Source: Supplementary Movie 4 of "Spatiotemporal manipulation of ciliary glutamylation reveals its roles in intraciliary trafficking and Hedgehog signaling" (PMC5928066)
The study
The authors build a chemically inducible system, STRIP, meant to bring a tubulin deglutamylase to the axoneme (microtubule core) of the primary cilium in living cells, and test what axonemal glutamylation does there. Rapamycin makes FKBP-tagged and FRB-tagged proteins bind each other.

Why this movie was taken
To follow a living cilium while the system is used. Mouse NIH3T3 fibroblasts were co-transfected, serum-starved for 24 h to form cilia, and given 100 nM rapamycin. Four panels, left to right: Cerulean3-FRB-MAP4m (cyan, axoneme anchor); CCP5CD-Neon-FKBP (green, catalytic domain of the deglutamylase CCP5, cytosolic before rapamycin); 5HT6-mCherry (red, ciliary membrane marker); merge. No channel reports glutamylation itself. Widefield fluorescence, one image every 2 min for 80 min. No clock is printed, and the frame at which rapamycin is added is not marked. A scale bar is drawn without a value; the related figure uses 4 µm, but this is not confirmed for the movie.

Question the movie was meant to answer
What happens to the length and shape of the cilium over time when the deglutamylase domain is recruited with rapamycin?

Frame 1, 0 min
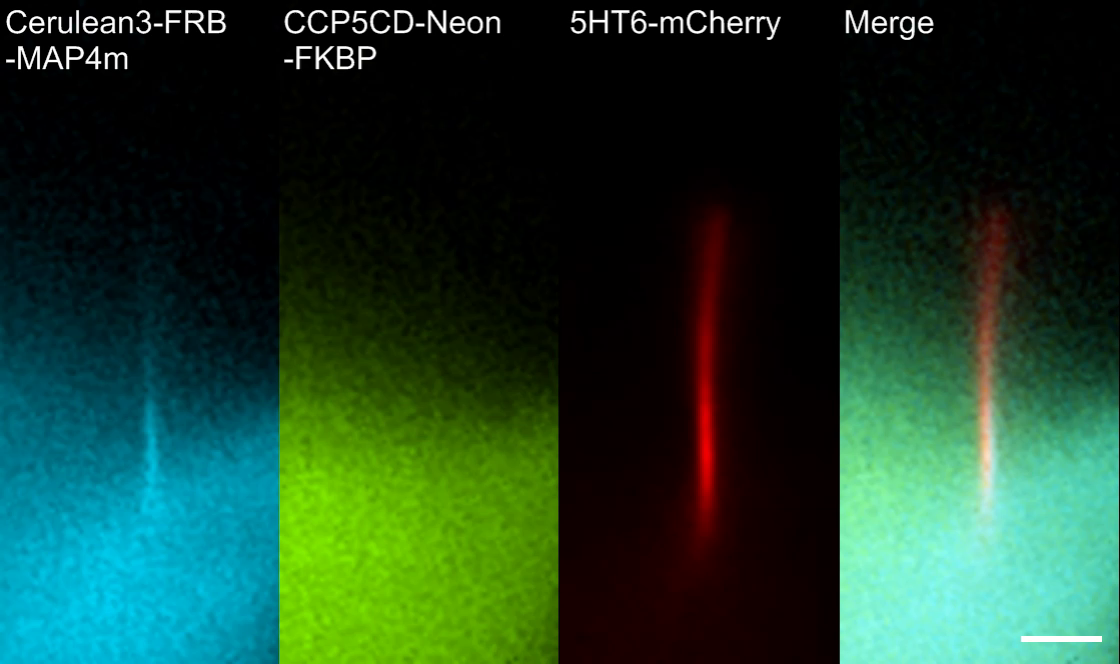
The serum-starved fibroblast has left the cell cycle and built a primary cilium, an antenna of nine microtubule doublets growing from a basal body inside a receptor-rich membrane. Ciliary tubulin normally carries glutamate side chains, added by TTLL ligases and trimmed by CCP enzymes; CCP5 removes the branch-point glutamate. In other work, these chains tune motor traffic and microtubule stability. Rapamycin should tether CCP5's catalytic domain to the MAP4m anchor, testing whether the assembled axoneme needs its glutamylation to keep its length and shape.

For now the enzyme appears unrecruited: CCP5CD-Neon-FKBP fills the cell body diffusely, with no line along the cilium, although the bright cytosol could hide a small amount near the base. The anchor is in place, as MAP4m marks a thin axoneme, clearest in the proximal part and fading toward the tip. That gradient may reflect less anchor bound distally or a tip lying out of focus, since 5HT6 also dims there. The 5HT6-labelled membrane is continuous and nearly straight, about four scale bars long. That would be roughly 16 µm if the bar is 4 µm, long for an NIH3T3 cilium; overexpressed 5HT6 is known to lengthen cilia. This is the intact baseline.

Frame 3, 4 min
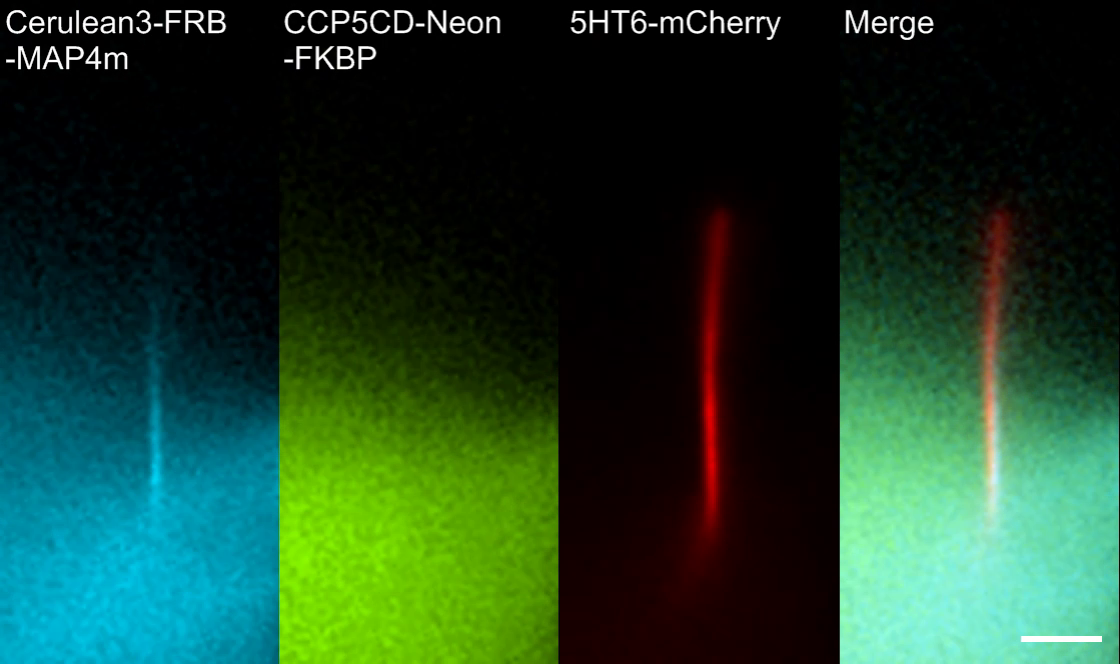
The cilium holds steady, and the enzyme is still not detectably on the axoneme. CCP5CD-Neon-FKBP remains diffuse in the cell body, with no line beside the MAP4m-marked microtubules. Either rapamycin has not yet been added, or too little enzyme has passed the ciliary gate and bound FRB to rise above the cytosolic glow. In other rapamycin-recruitment work, cytosolic proteins take minutes to accumulate in cilia, so this short lag cannot separate the two.

The 5HT6-labelled membrane keeps its length and gentle curve, so the axoneme beneath is probably intact. MAP4m could be traced farther toward the tip at 2 min, then less far again at 4 min, while the membrane tip looks sharper now. Such back-and-forth fits slight tilting or focus drift better than anchor binding and leaving, and favours focus as part of the earlier proximal-to-distal gradient. These minutes therefore extend the baseline.

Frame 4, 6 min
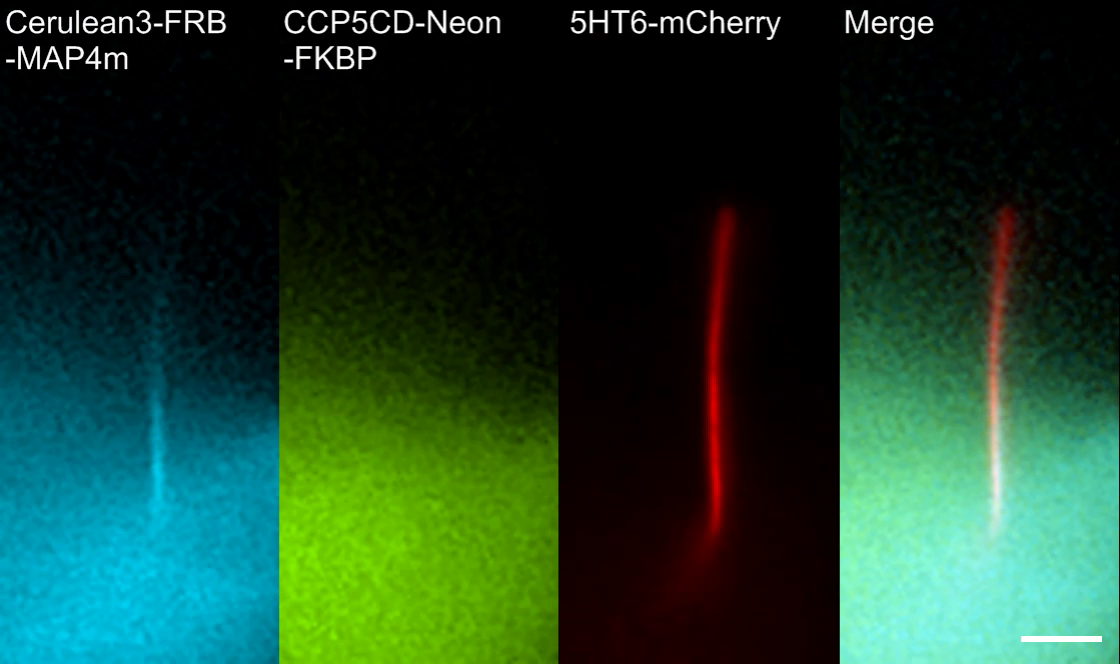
The cilium is still in its baseline state. CCP5CD-Neon-FKBP remains diffuse in the cell body with no line along the MAP4m-marked axoneme, so recruitment is still undetectable, and the 5HT6-labelled membrane keeps its length to within the blur at its ends. The whole cilium has shifted very slightly sideways, its shape nearly unchanged. A non-motile cilium can be carried passively by its cell or by the medium, so this needs no change in the axoneme.

The faint 5HT6 signal that slants from the ciliary base into the cell body is easier to see now. It was already present at 4 min, and the membrane is also sharper near the base, so a small change in focus is the likeliest reason. It could be the ciliary pocket, where the plasma membrane folds around the base, or receptor-carrying membrane nearby; this view cannot tell them apart, and it gives no sign that membrane is leaving the cilium.

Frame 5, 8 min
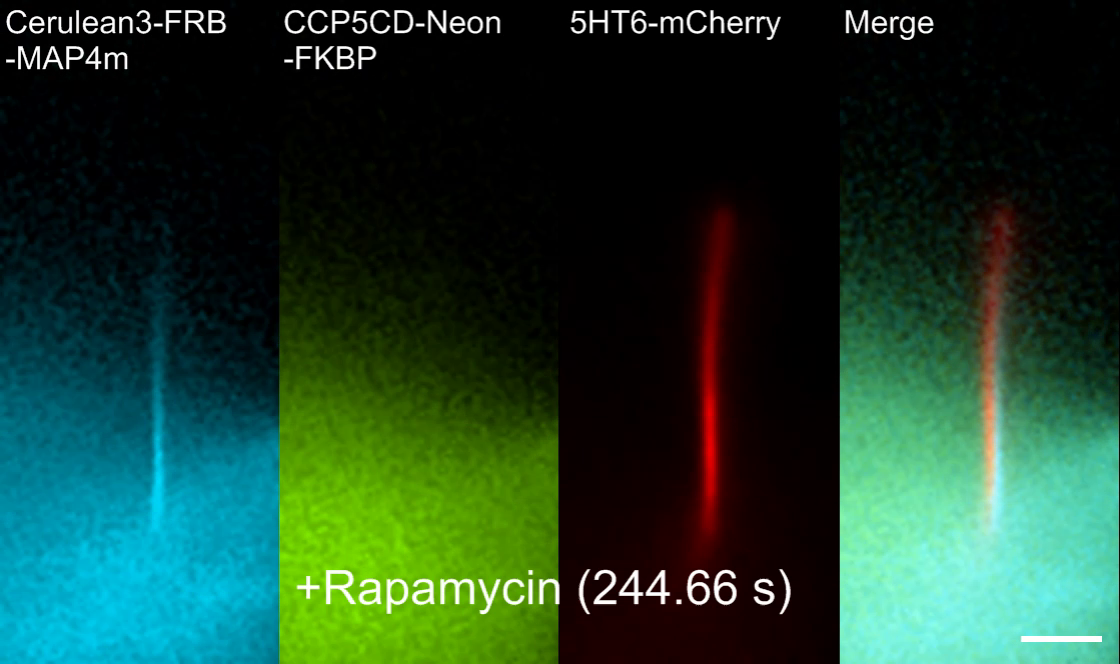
Rapamycin now enters the experiment, so FKBP on the enzyme can begin to bind FRB on the anchor, but recruitment is not yet visible. CCP5CD-Neon-FKBP still fills the cell body diffusely, with no line along the MAP4m-marked axoneme. This settles the earlier doubt: the preceding frames are most likely pre-drug baseline. The caption's 244.66 s is probably the time of addition, as in companion recordings from this study. It disagrees with 8 min, so either the caption sits late or the minute labels run up to twofold long; delays are best counted from the caption.

The cilium keeps its length and gentle curve. MAP4m is sharper and traceable farther toward the tip, while the distal 5HT6 membrane and the faint signal at the base have blurred, which fits a focus change better than new anchor binding. The membrane lies slightly beside the axoneme in the merge, with the same offset as at 2 min, when MAP4m was also sharp. That points to focus-dependent misalignment between channels, not to membrane detachment or a jolt from drug addition.

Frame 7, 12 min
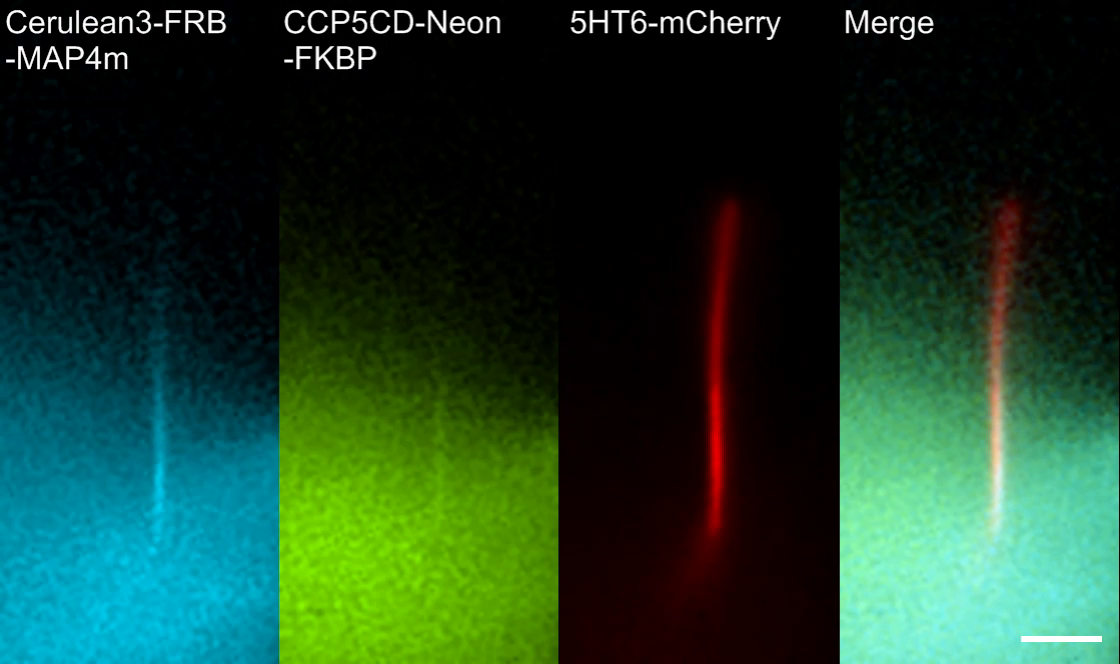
Rapamycin has probably begun to recruit the enzyme. CCP5CD-Neon-FKBP now shows a very faint line, hinted at by 10 min, along the proximal axoneme where MAP4m is strongest. Cerulean3 bleed-through is unlikely, because MAP4m was sharper at 8 min with no matching line. The enzyme probably diffuses through the ciliary gate and is held as rapamycin joins its FKBP to FRB on the anchor. Most still fills the cytosol, and none is detectable distally, where there may be less anchor or poorer focus.

The 5HT6-labelled cilium keeps its length to within blur and its gentle curve, so this early capture has not visibly altered the axoneme; whether glutamate removal has begun cannot be seen. Membrane and axoneme overlap better as MAP4m softens, and the returning basal membrane signal also fits refocusing.

The caption stayed at 244.66 s at 10 min, so it marks one moment and is not a running clock; the true frame interval remains uncertain.

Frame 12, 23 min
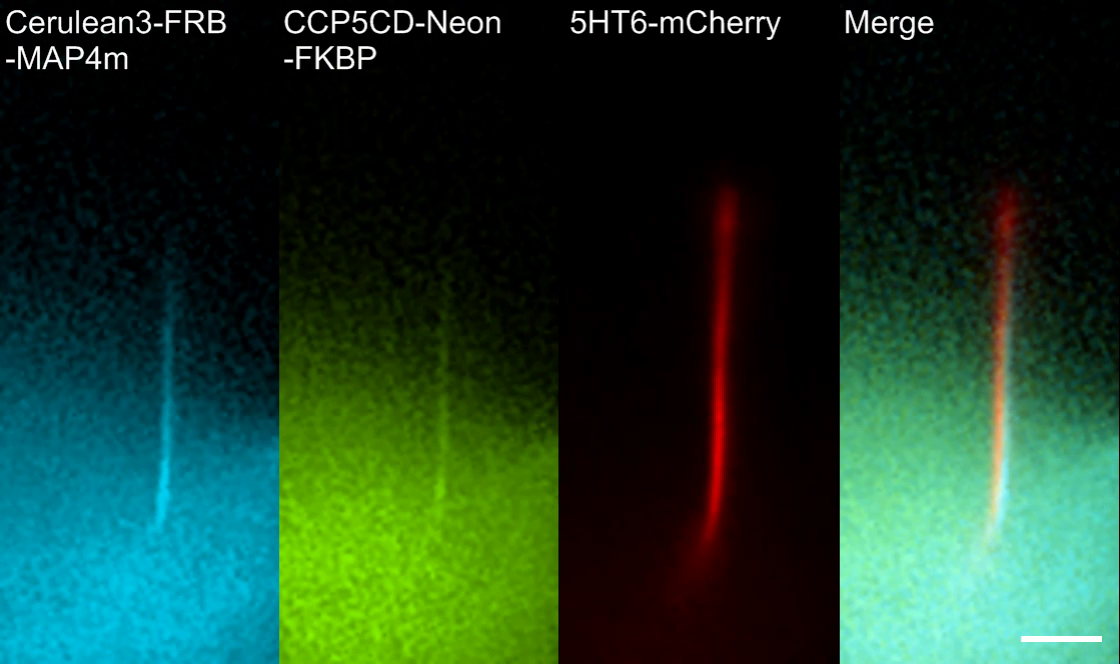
CCP5's catalytic domain is captured along the axoneme early in this interval, and then appears to hold near a plateau. The CCP5CD-Neon-FKBP line is already clear and reaches into the distal half by 14 min, roughly 6 minutes after the rapamycin caption. It softens at 16 min and is brightest at 23 min, but MAP4m also sharpens then, and the enzyme-to-anchor ratio is about the same at 14 and 23 min. The late gain is therefore mostly focus. Capture itself is real, since MAP4m was similarly sharp at 8 min without an enzyme line. The enzyme probably enters by diffusion and is held wherever anchor is available, so the weaker distal signal need not mean that it advances as a front. The cytosol stays bright, as expected if the cilium binds only a small share of a large pool.

The cilium has lengthened in view. Its 5HT6-labelled tip has moved outward, and its visible length is about 7% greater than at 6 min. This could be growth or a cilium tilting into the focal plane. The distal part is straighter and sharper and the base more curved, so tilt probably contributes, but alone it would have to be steep. Membrane and axoneme separate again as MAP4m sharpens at 23 min, as expected from channel misalignment. Any loss of glutamates has not yet visibly destabilised the axoneme.

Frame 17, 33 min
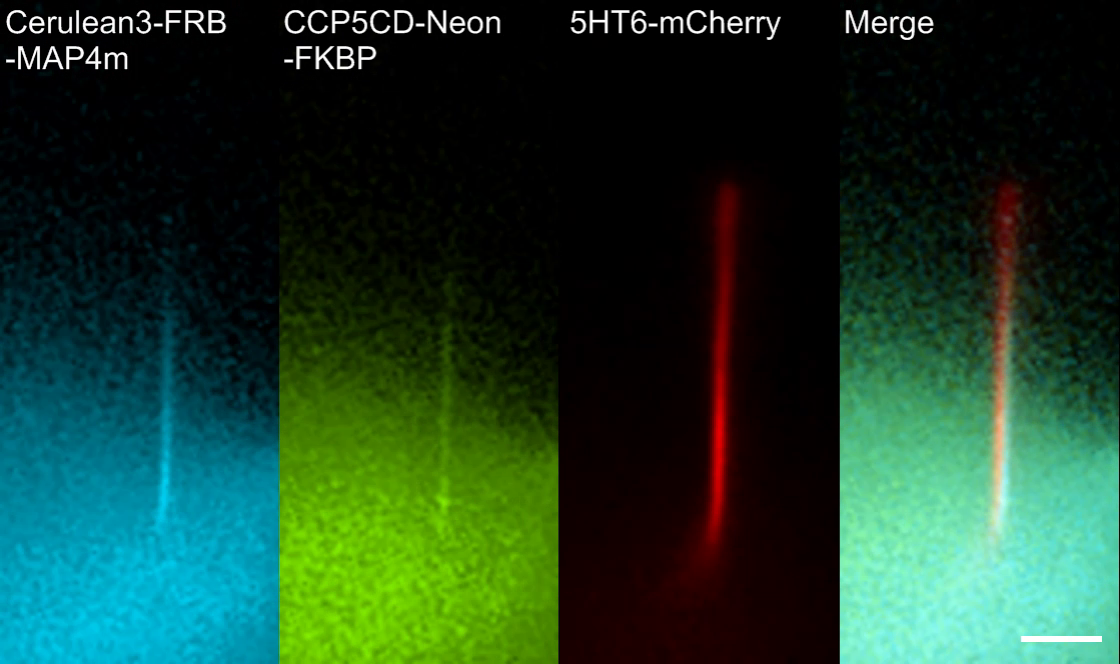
The axoneme still holds CCP5's catalytic domain, and about 25 minutes after the rapamycin caption the cilium is longer in view than before the drug. CCP5CD-Neon-FKBP almost disappears by 31 min, then returns at 33 min at least as clearly as at 23 min, while MAP4m sharpens and blurs in step. The enzyme probably did not leave and rebind so quickly; focus hides a weak line against the bright cytosol. MAP4m is slightly dimmer at 33 min than at 23 min, but the ratio of enzyme to anchor varies too much with focus to show further capture.

The 5HT6-labelled membrane remains continuous, and its tip has moved still farther from the cell edge. Visible length at 33 min is roughly 10% above the 6 min baseline, about 1.7 µm if the bar is 4 µm. Tilt alone would require the tip to have started several micrometres out of focus, more than its modest blur suggests, so some real elongation or uncurling is plausible, with no evidence that the enzyme caused it. Any glutamate loss so far has therefore not caused visible disassembly.

The membrane-axoneme offset recurs on the same side at 29 and 33 min, when MAP4m is sharp, as expected from focus-dependent channel misalignment.

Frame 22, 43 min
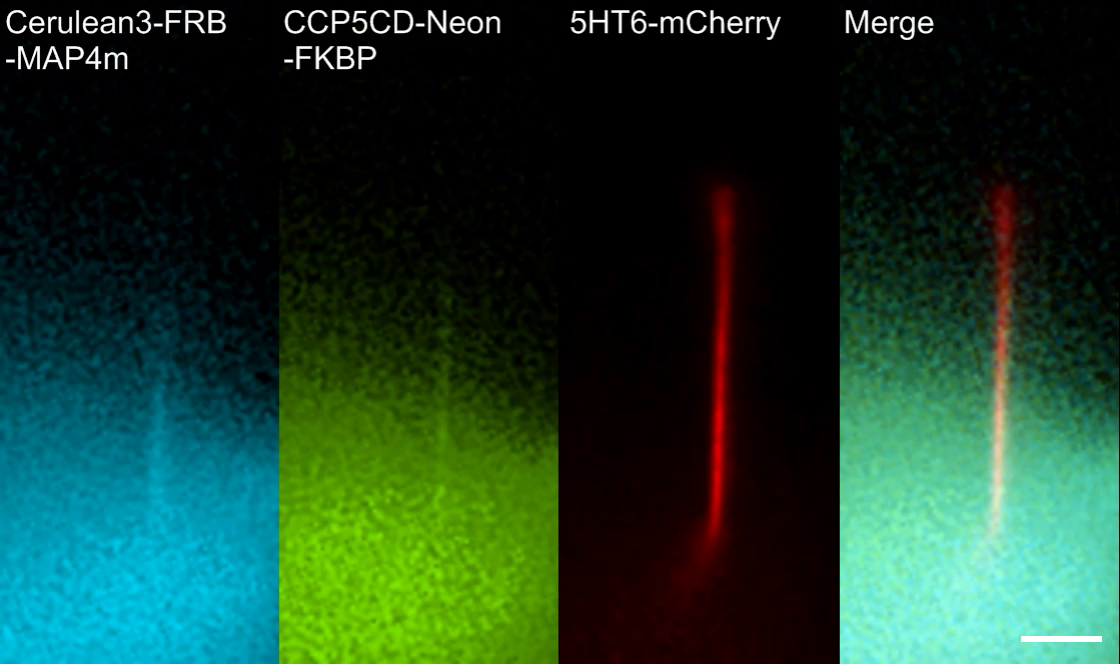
About 35 minutes after the rapamycin caption, the axoneme still supports a full-length cilium with CCP5's catalytic domain bound. CCP5CD-Neon-FKBP is clear at 35 min, still present at 37 min, faint at 39 and 41 min although MAP4m is sharp, and partly back at 43 min. Enzyme and anchor signals therefore do not strictly vary together, and nothing here shows a rising enzyme-to-anchor ratio; the two channels may focus at slightly different depths. The 5HT6-labelled membrane stays continuous, and at 43 min its length is within about 2% of the 33 min value. Any glutamates already lost have not been enough to make the doublets visibly disassemble, though the extent of removal is unknown.

The anchor has probably not fallen off at 43 min. MAP4m was sharp through 41 min, then abruptly widened, dimmed and shifted sideways onto the membrane, while enzyme persists; defocus explains this better and supports the channel-misalignment reading.

The ciliary tip bends briefly. It already leans to one side at 35 min, becomes a bright bent knob at 37 min, and by 39 to 41 min is dim and blunt, sitting slightly nearer the cell before moving out again at 43 min. A flexible end folding and swinging through the focal plane fits this sequence; a short-lived membrane bulge is possible, and no fragment is seen leaving.

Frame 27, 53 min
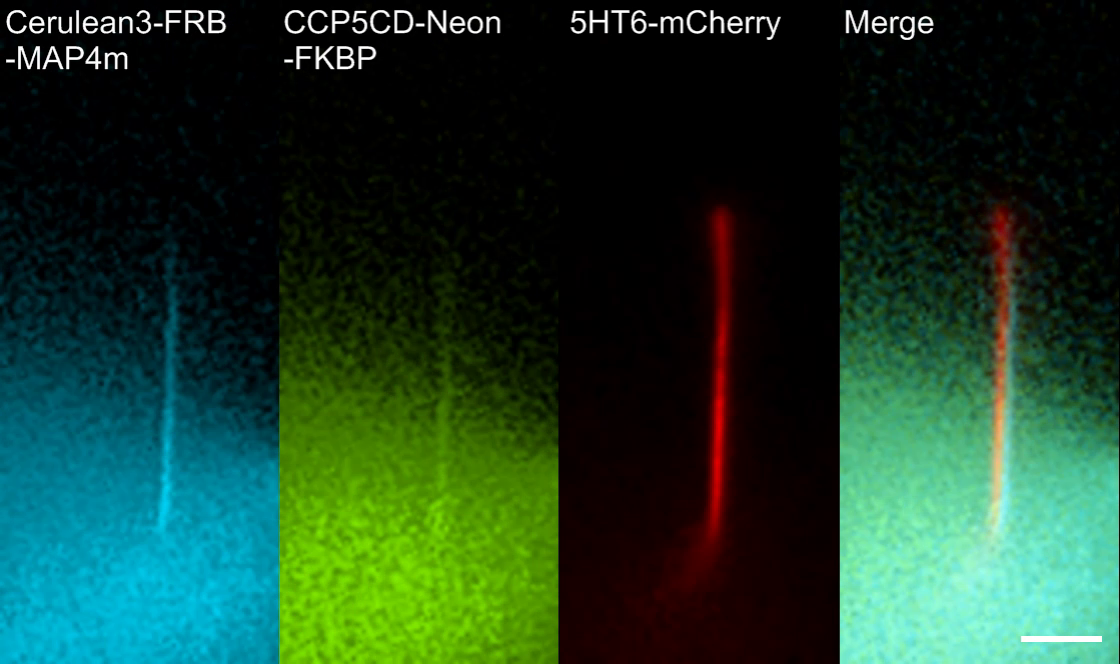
The cilium pulls in slightly at its tip, about 45 minutes after the rapamycin caption. The tip of the 5HT6-labelled membrane drifts toward the cell from 45 to 51 min, when it often looks dim and blunt, then sits clearly nearer at 53 min while the base stays put. The total loss is about 6% of the length since 43 min, which takes back more than half of the earlier extension and leaves the cilium no shorter than before the drug. The tip is sharply outlined at 53 min, so blur alone is a poor explanation, and tilt would have to be steep. The distal third bends slightly at 49 and 53 min, so the last part of the cilium may have folded over. If the loss is real shortening, distal microtubules may be losing subunits, or the tip may have been shed between frames; no fragment is visible. A lasting loss in later frames would favour true shortening or a stable fold.

MAP4m returns as a sharp line by 45 min and stays traceable into the distal cilium, confirming that the anchor had not left at 43 min. CCP5CD-Neon-FKBP is clear and long at 45 min, nearly lost at 51 min and partly back at 53 min, so some enzyme is still held along an axoneme that remains largely assembled.

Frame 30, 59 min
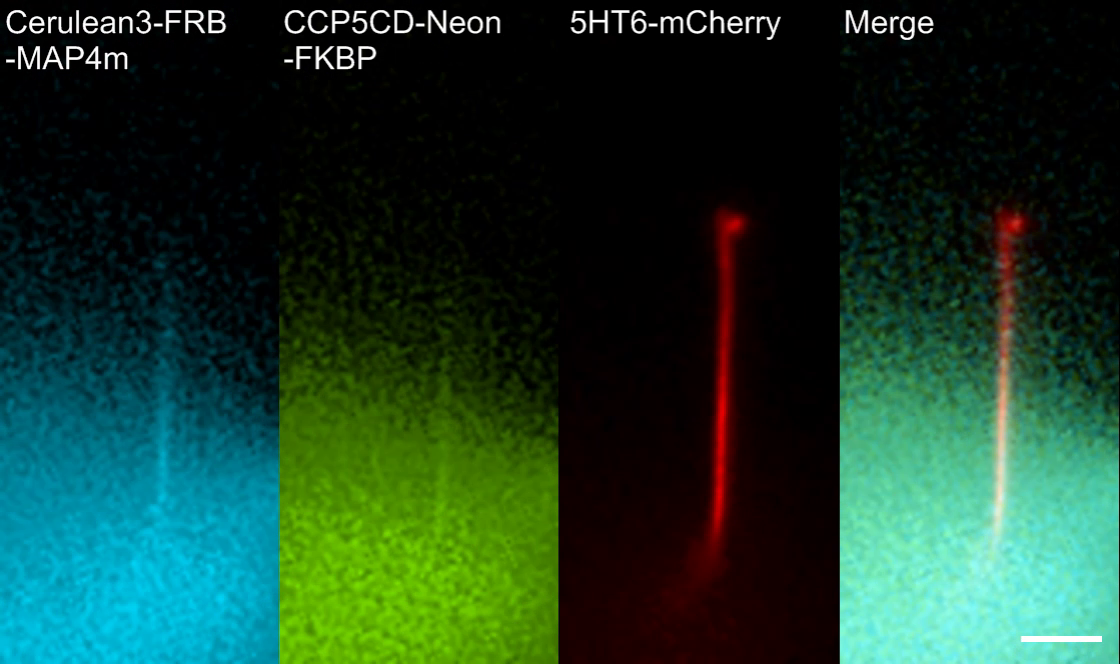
The ciliary tip is changing shape, about 51 minutes after the rapamycin caption. At 55 min the 5HT6-labelled tip still has no knob, though the distal shaft leans slightly to one side; at 57 and 59 min a bright knob sits on the opposite side, while the shaft below stays sharp. The tip signal rises by roughly half in one frame, with the tip no nearer the cell. The membrane may be bulging, perhaps toward shedding a vesicle, or an end already folded along the line of sight may have swung into view. Weakened distal microtubules could permit either, but MAP4m is too faint at the tip to show whether axoneme lies inside. No fragment has separated. The knob at 37 min was gone in the next frame, whereas this one persists.

The small length loss persists without clearly growing. The 5HT6 signal summed along the cilium has not fallen compared with 43 min, which favours a folded or compacted end over shed membrane. MAP4m dims and broadens only at 59 min, again moving onto the membrane in the merge, so defocus is likelier than anchor loss. CCP5CD-Neon-FKBP is nearly lost at 55 min, faint at 57 min and clearly back along the proximal half at 59 min, so enzyme remains bound.

